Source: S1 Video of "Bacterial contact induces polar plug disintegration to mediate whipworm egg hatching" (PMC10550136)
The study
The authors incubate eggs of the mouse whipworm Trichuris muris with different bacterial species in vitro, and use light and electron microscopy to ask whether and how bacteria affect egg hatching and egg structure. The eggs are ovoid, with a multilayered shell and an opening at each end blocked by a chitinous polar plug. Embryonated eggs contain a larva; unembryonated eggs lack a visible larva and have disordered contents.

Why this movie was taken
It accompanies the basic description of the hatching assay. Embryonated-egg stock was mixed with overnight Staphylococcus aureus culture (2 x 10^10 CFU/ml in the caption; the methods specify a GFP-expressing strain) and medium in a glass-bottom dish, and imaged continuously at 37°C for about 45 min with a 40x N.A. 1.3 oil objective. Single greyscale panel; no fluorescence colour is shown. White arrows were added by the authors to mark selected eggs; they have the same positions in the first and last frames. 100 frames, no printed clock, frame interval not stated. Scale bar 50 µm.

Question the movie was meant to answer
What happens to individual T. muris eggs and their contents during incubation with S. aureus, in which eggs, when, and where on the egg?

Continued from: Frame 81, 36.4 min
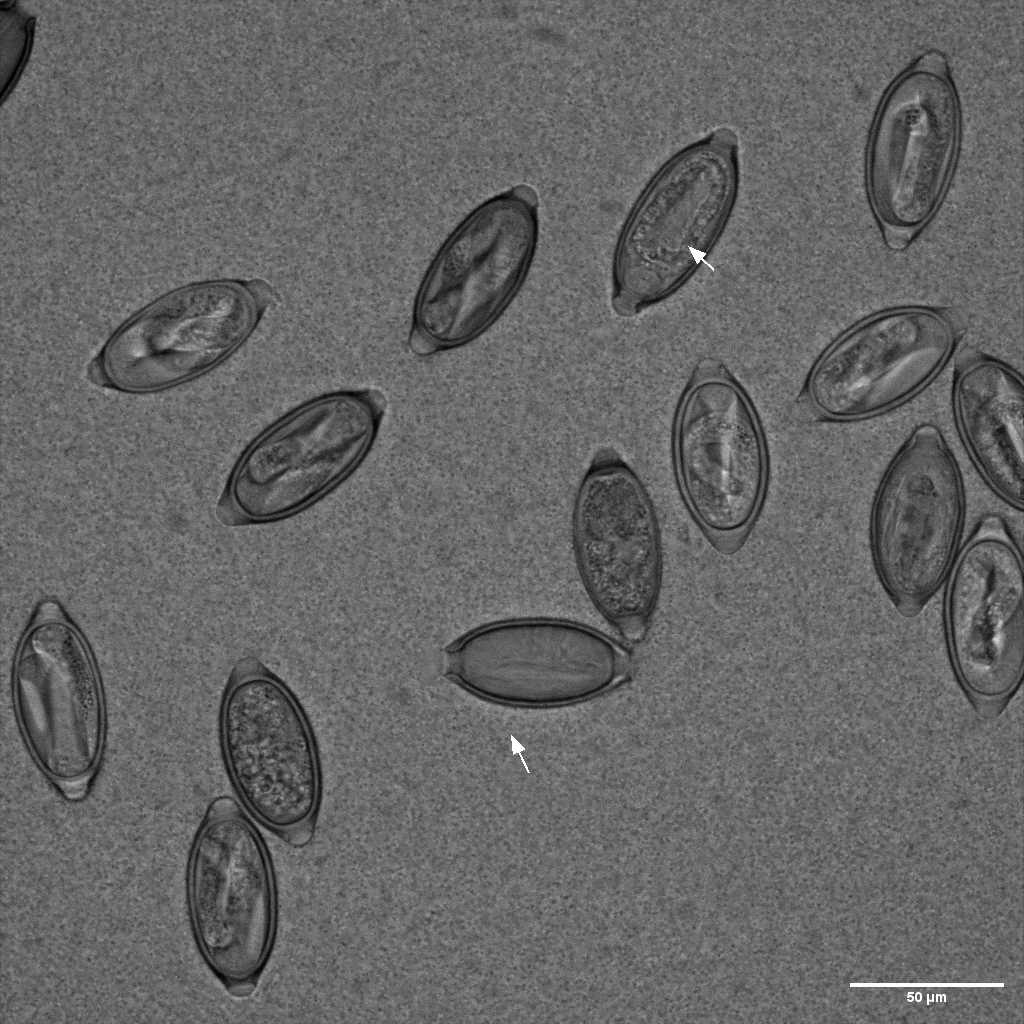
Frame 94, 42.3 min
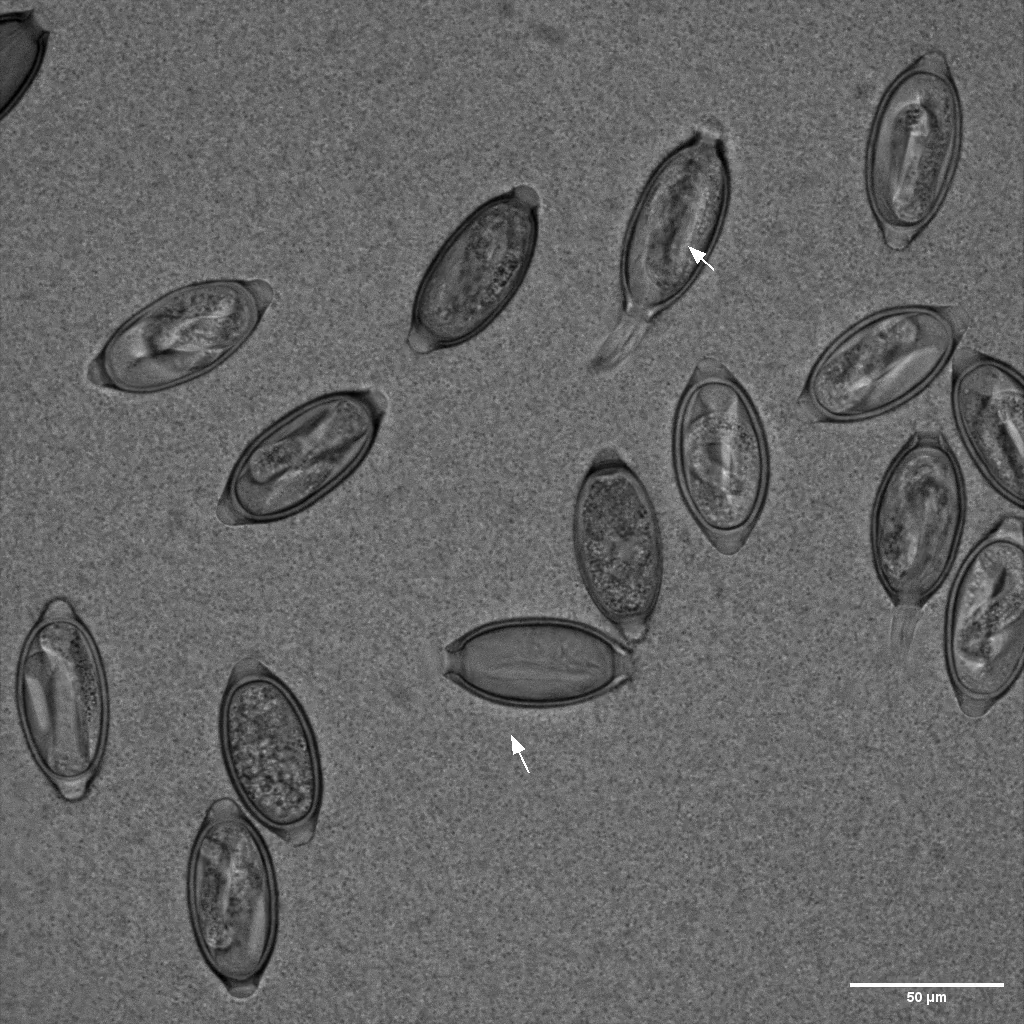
Both eggs now begin to hatch, and in the cluster egg the plugs yield while the larva is still. One plug there loses its rounded tip between 36.8 and 37.7 min, leaving a faint film beyond the collar, and the opposite plug swells into a bright cap by 38.2 min; the larva's granules do not move until about 39 min. Pushing by the larva therefore cannot be the immediate cause of these changes. Softening by enzymes, fluid pressure, or both would fit, and bacterial and larval digestion remain indistinguishable. The larva then moves vigorously, and at 42.3 min it projects about 20 µm through the pole whose plug had thinned first, while the cap at the other pole is gone, leaving a flat collar.

The upper arrowed larva differs: it becomes more active from about 37 min, before its plugs change. The plug at the exit pole swells at 39.5 min and the opposite one by 40.5 min. By 41.8 min the body reaches into the exit plug, and by 42.3 min it projects about 20 µm. Exit starts about 15 minutes after either larva first stirred.

The embryonated egg beside the upper arrowed one also activates from about 37 min: its crisp fold breaks up, its contrast falls by half by 39.5 min, and its movement fades after 41 min with both plugs in place. Both unembryonated eggs stay closed.

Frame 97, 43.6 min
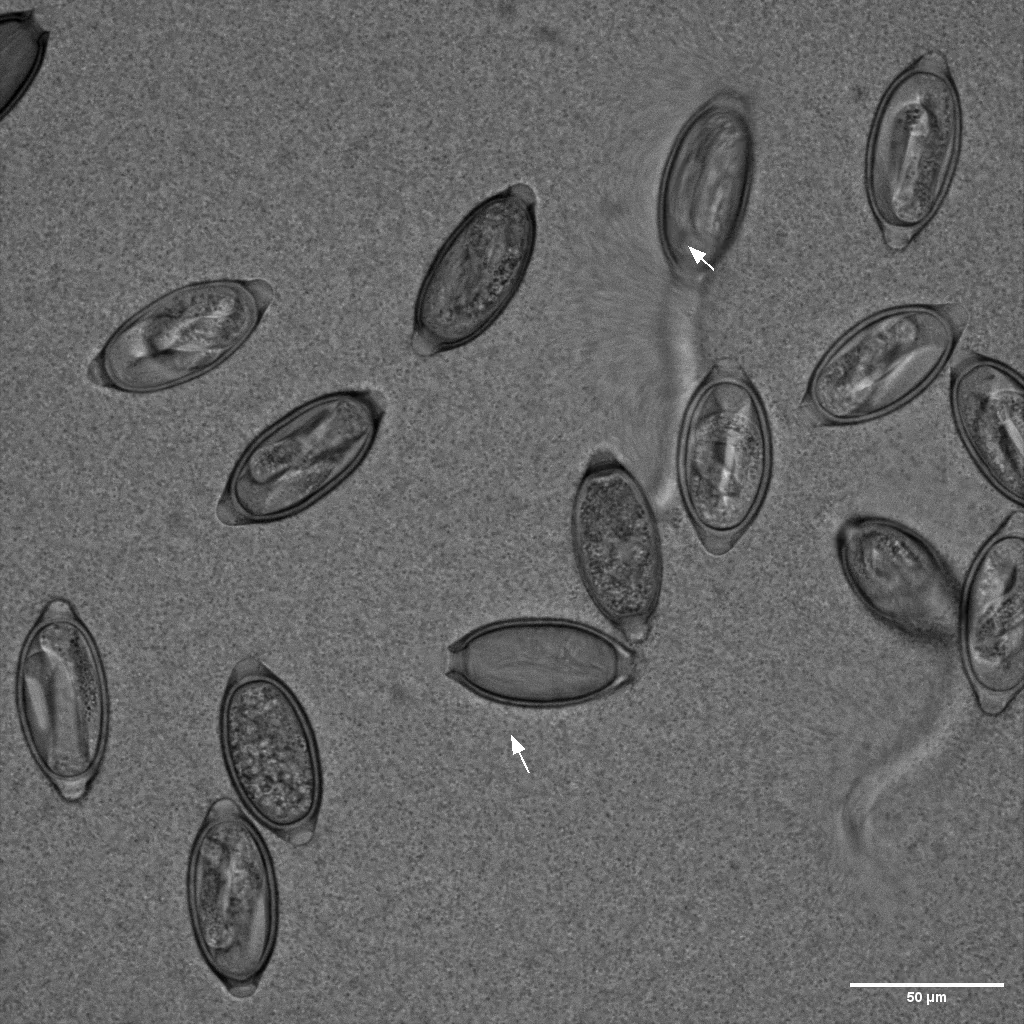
Both larvae are now driving themselves out through the opened poles, so exit is fast compared with the 15 minutes or so since they first stirred. From 42.3 to 43.6 min, the upper arrowed larva lengthens outside its shell from about 20 to 75 µm. The cluster larva goes from about 20 to 60 µm by 42.7 min, then bends in a long curve.

Neither is free: folded body lengths remain in both shells. The narrow collar probably grips each body, so bending outside swings the shell; earlier work also describes an abrupt emergence of the front end, after which the rest squeezes out slowly (PMC11819529). The cluster egg tilts out of focus and turns sharply, and the arrowed egg shifts and rotates. Neighbours move slightly, but their larvae keep their folds.

At 42.7 min, the cluster egg's opposite pole is still a flat collar with no larva passing through, supporting plug failure at both ends. The dulled egg beside the arrowed one stays plugged, as do the unembryonated eggs.

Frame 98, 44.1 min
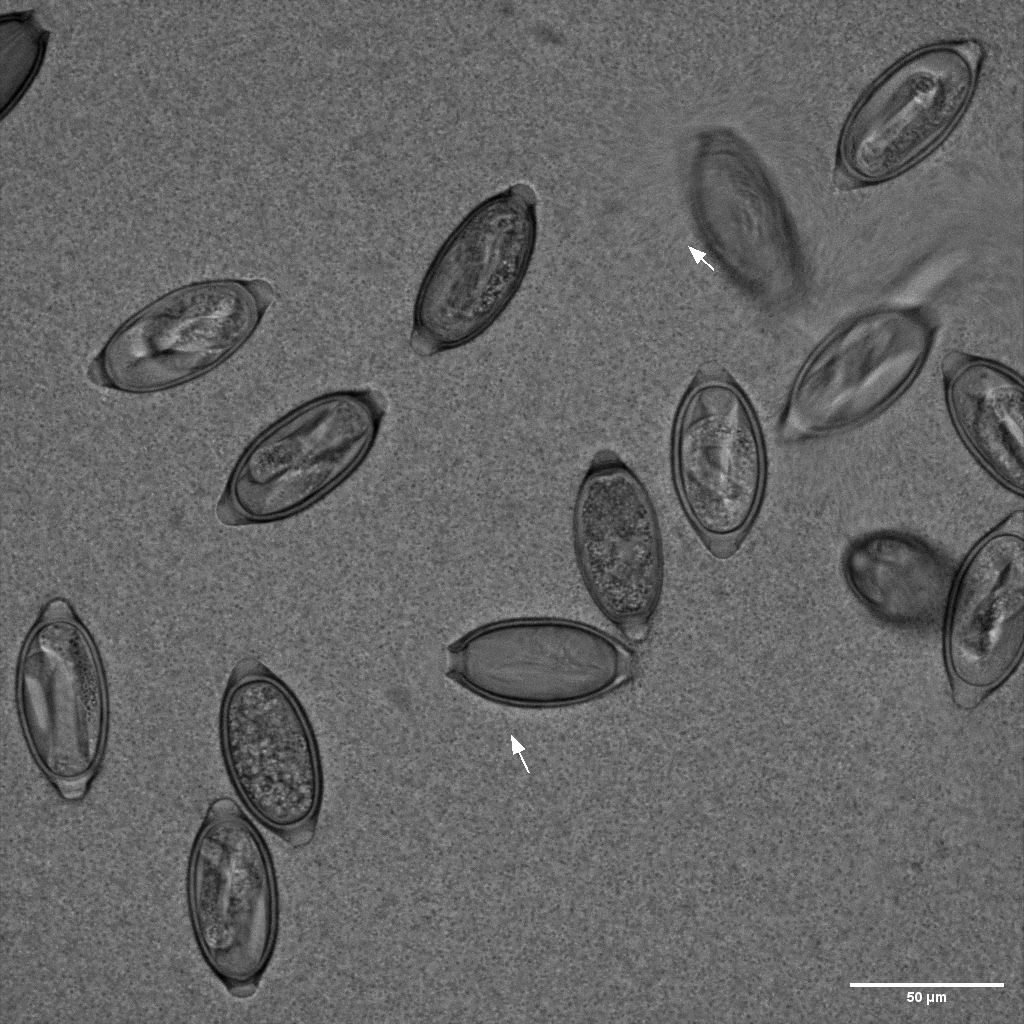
The two larvae still leaving their shells keep thrashing, and the half-hatched bodies now act as levers that move more than their own eggs. The upper arrowed shell swings about 35° and tilts out of focus in half a minute. Its exit pole turns toward the right-hand neighbours, where a blurred, pale body segment, probably this larva, sweeps past the nearest egg. That egg shifts and tilts, and the one above it turns by about 35°, yet both larvae inside stay folded, so these movements are passive.

The cluster shell looks much shorter, so it has tipped nearly on end. Its larva's outer part is no longer visible, and neither exit can be called complete. The grip of the collar probably slows the last part, as in the first arrowed egg.

In the dulled egg beside the arrowed one, granules and folds shift again while the shell stays still and both plugs hold, so this larva remains in the stage before plug opening. Both unembryonated eggs stay closed.

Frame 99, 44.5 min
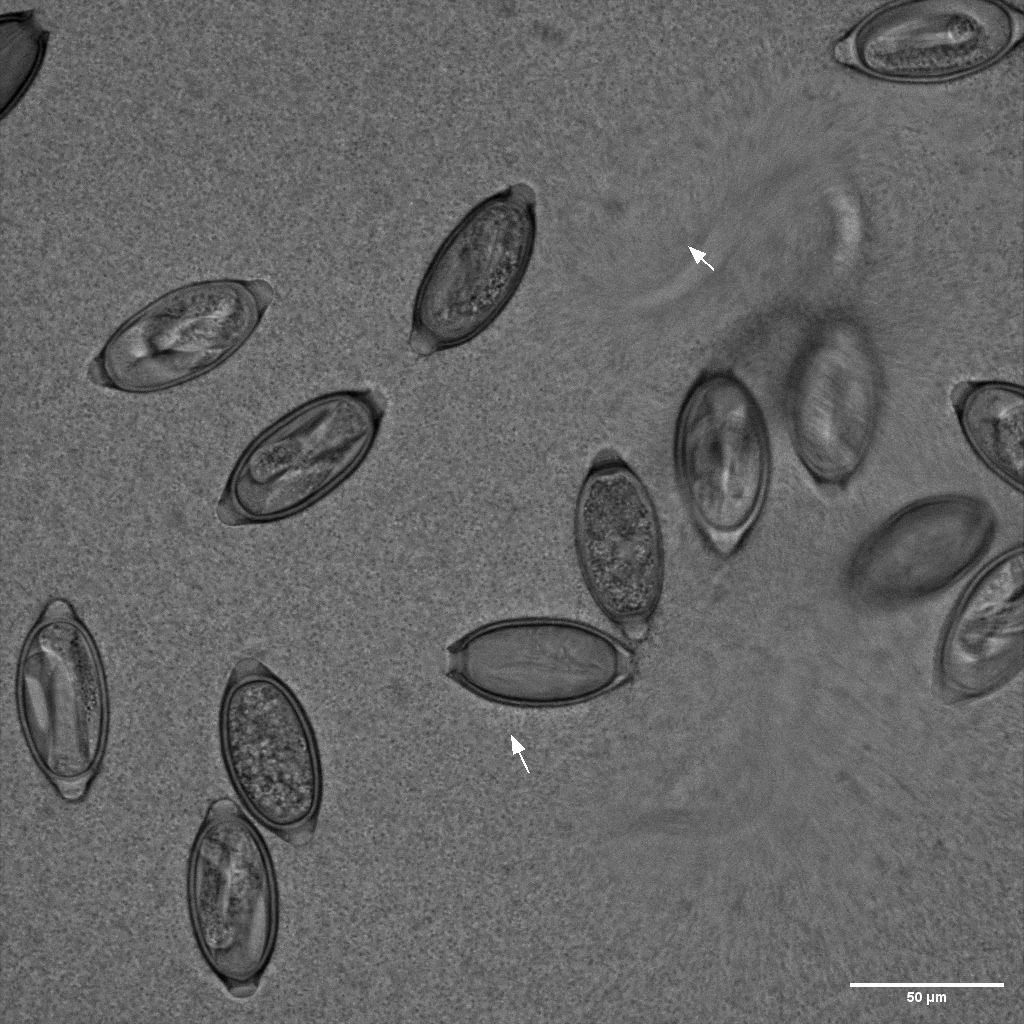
Both hatching larvae are now thrashing hard enough to stir the medium across this half of the field, so the last phase of hatching is the most vigorous. The upper arrowed egg has been swung away from its place within half a minute. A pale, curved body sweeps through the space it left, and a dark blur between the neighbouring eggs may be its shell tipped out of focus, so I cannot tell whether this larva is free.

The cluster egg has swung back toward lying flat. Its interior looks smooth, without the larval folds seen at 43.6 min, so most of this larva has probably left, although defocus could also hide folds. Neither pole is sharp enough to show whether the hind end is still held in the collar.

The surrounding eggs are pushed or carried by flow: the upper-right egg turns by about 40° with its larva's fold intact. Away from the thrashing, eggs barely move, so the larvae are the only visible source of these displacements. The dulled egg and both unembryonated eggs remain unhatched.

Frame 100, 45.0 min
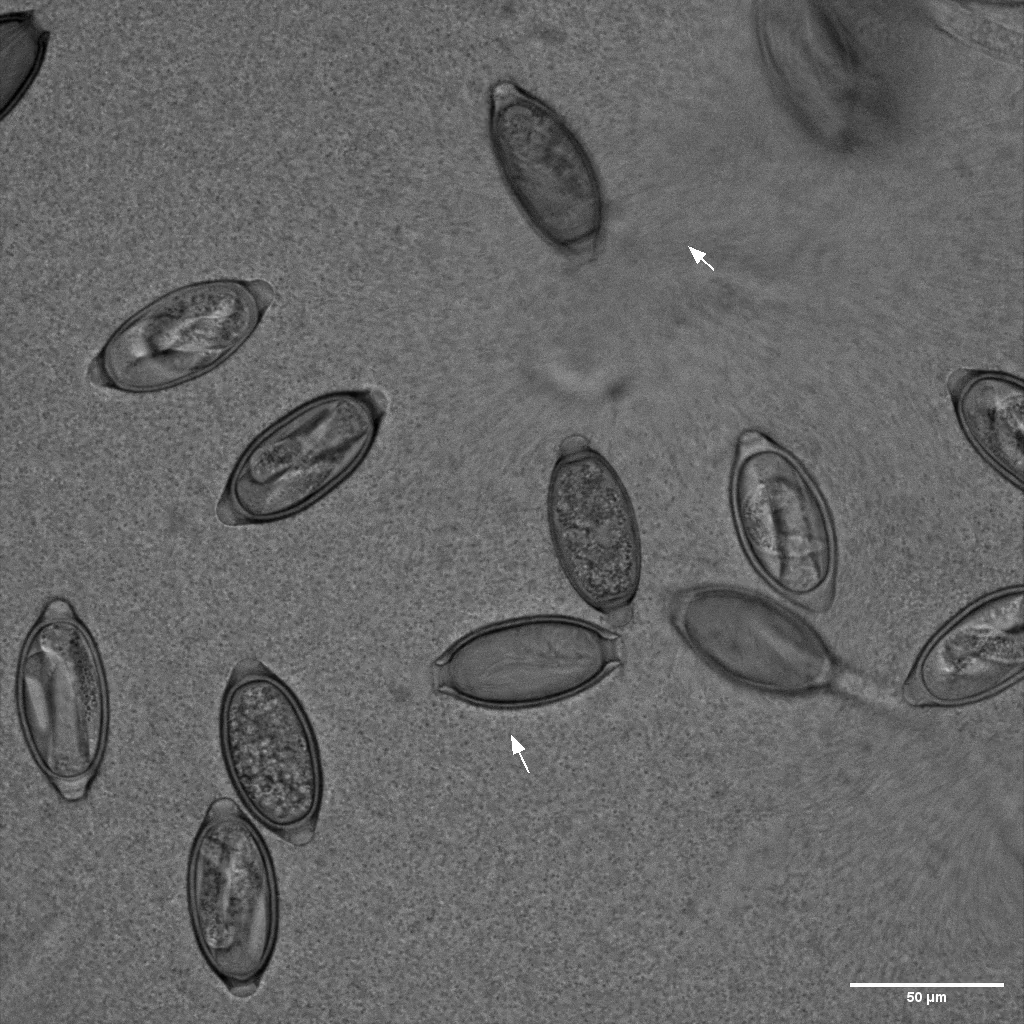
The larva in the right-hand cluster is still leaving its shell. Its egg, probably the same one dragged about 60 µm, now lies flat with a slender body running out through one pole. The shell interior is nearly smooth, so most of the larva is outside and the collar still grips its last part.

Thrashing also carries the dulled egg about 40 µm and turns it by roughly 60°. Its granules gather toward the plugged pole, while the opposite plug looks faint and ragged, possibly starting to yield about eight minutes after this larva first stirred; tilt could mimic this. The upper arrowed shell cannot be identified, and a curved blur near its old place may be its larva, so its release is unconfirmed.

Both unembryonated eggs end with plugs in place. *S. aureus* exposure alone has therefore not visibly opened every egg within 45 min, consistent with a larval contribution, though two eggs are a small comparison.

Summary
A whipworm egg hatches when its larva becomes active, its polar plugs yield, and the larva drives out through a shell that keeps its shape. At 0 min all clearly visible eggs are plugged. A larva leaves the upper-left edge egg through one pole by 2.7–5.5 min. The lower arrowed larva moves from about 2.7 min, quietens after 7 min, has a bulging plug by 13.2 min, projects by 14.5 min and is free by 17.3 min. The upper arrowed larva and one in the right-hand cluster first stir at about 26.5 min. The cluster egg's plugs give way at 37–38 min and the arrowed egg's at 39.5–40.5 min; both larvae are emerging at 42.3 min. At 45.0 min the cluster larva is still partly held, and release of the arrowed larva is unconfirmed. A fourth followed egg activates from about 37 min without hatching. Bacteria probably start this sequence, but their action on the plugs is not visible here.

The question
The movie answers this partly. It shows which eggs hatch, when and where: the edge egg, both arrowed eggs and one cluster egg release or begin releasing larvae through a pole, never through the side wall. In the three followed from the start, larval movement comes before the first plug change, but in the cluster egg the plugs change while the larva is still. Most other embryonated eggs stay closed, and both unembryonated eggs keep their plugs and granular contents throughout. The movie does not show that *S. aureus* causes hatching, since it has no bacteria-free control, and it cannot resolve bacteria or enzymes acting on plugs. Two unembryonated eggs are too few to prove that a larva is needed.

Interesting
1. Hatching has phases: a burst of movement, a lull, then plug change and exit. The lull is complete in the cluster egg and partial in both arrowed eggs. The first plug change comes about 10–13 minutes after first movement, despite starts some 24 minutes apart, and in the cluster egg it comes with no visible larval pushing. I am fairly sure of the order, from three eggs. Time many eggs, with and without larval paralysis or inhibitors; serine protease inhibition is known to block bacteria-induced hatching (PMC11819529).

2. The non-exit plug also changes: it is lost in the lower arrowed egg as the larva emerges, and swells into a cap in the other two. Both plugs may weaken together, or share internal pressure. I am fairly sure of the change, not its cause. Electron microscopy of both poles in active, unhatched eggs could separate these.

3. Folds lose about 40–60% of their contrast in all four followed active eggs, before a plug visibly opens, and it stays low when the cluster larva is still. The upper-left larva moved at 13–18 and 30–32 min, kept its contrast and did not hatch. Movement alone may thus be insufficient, and a change in internal fluid or shell permeability may mark commitment; uncoiling could look similar. I am sure of the contrast change, unsure of its meaning. Test dye entry and trehalose release alongside quantitative phase imaging.

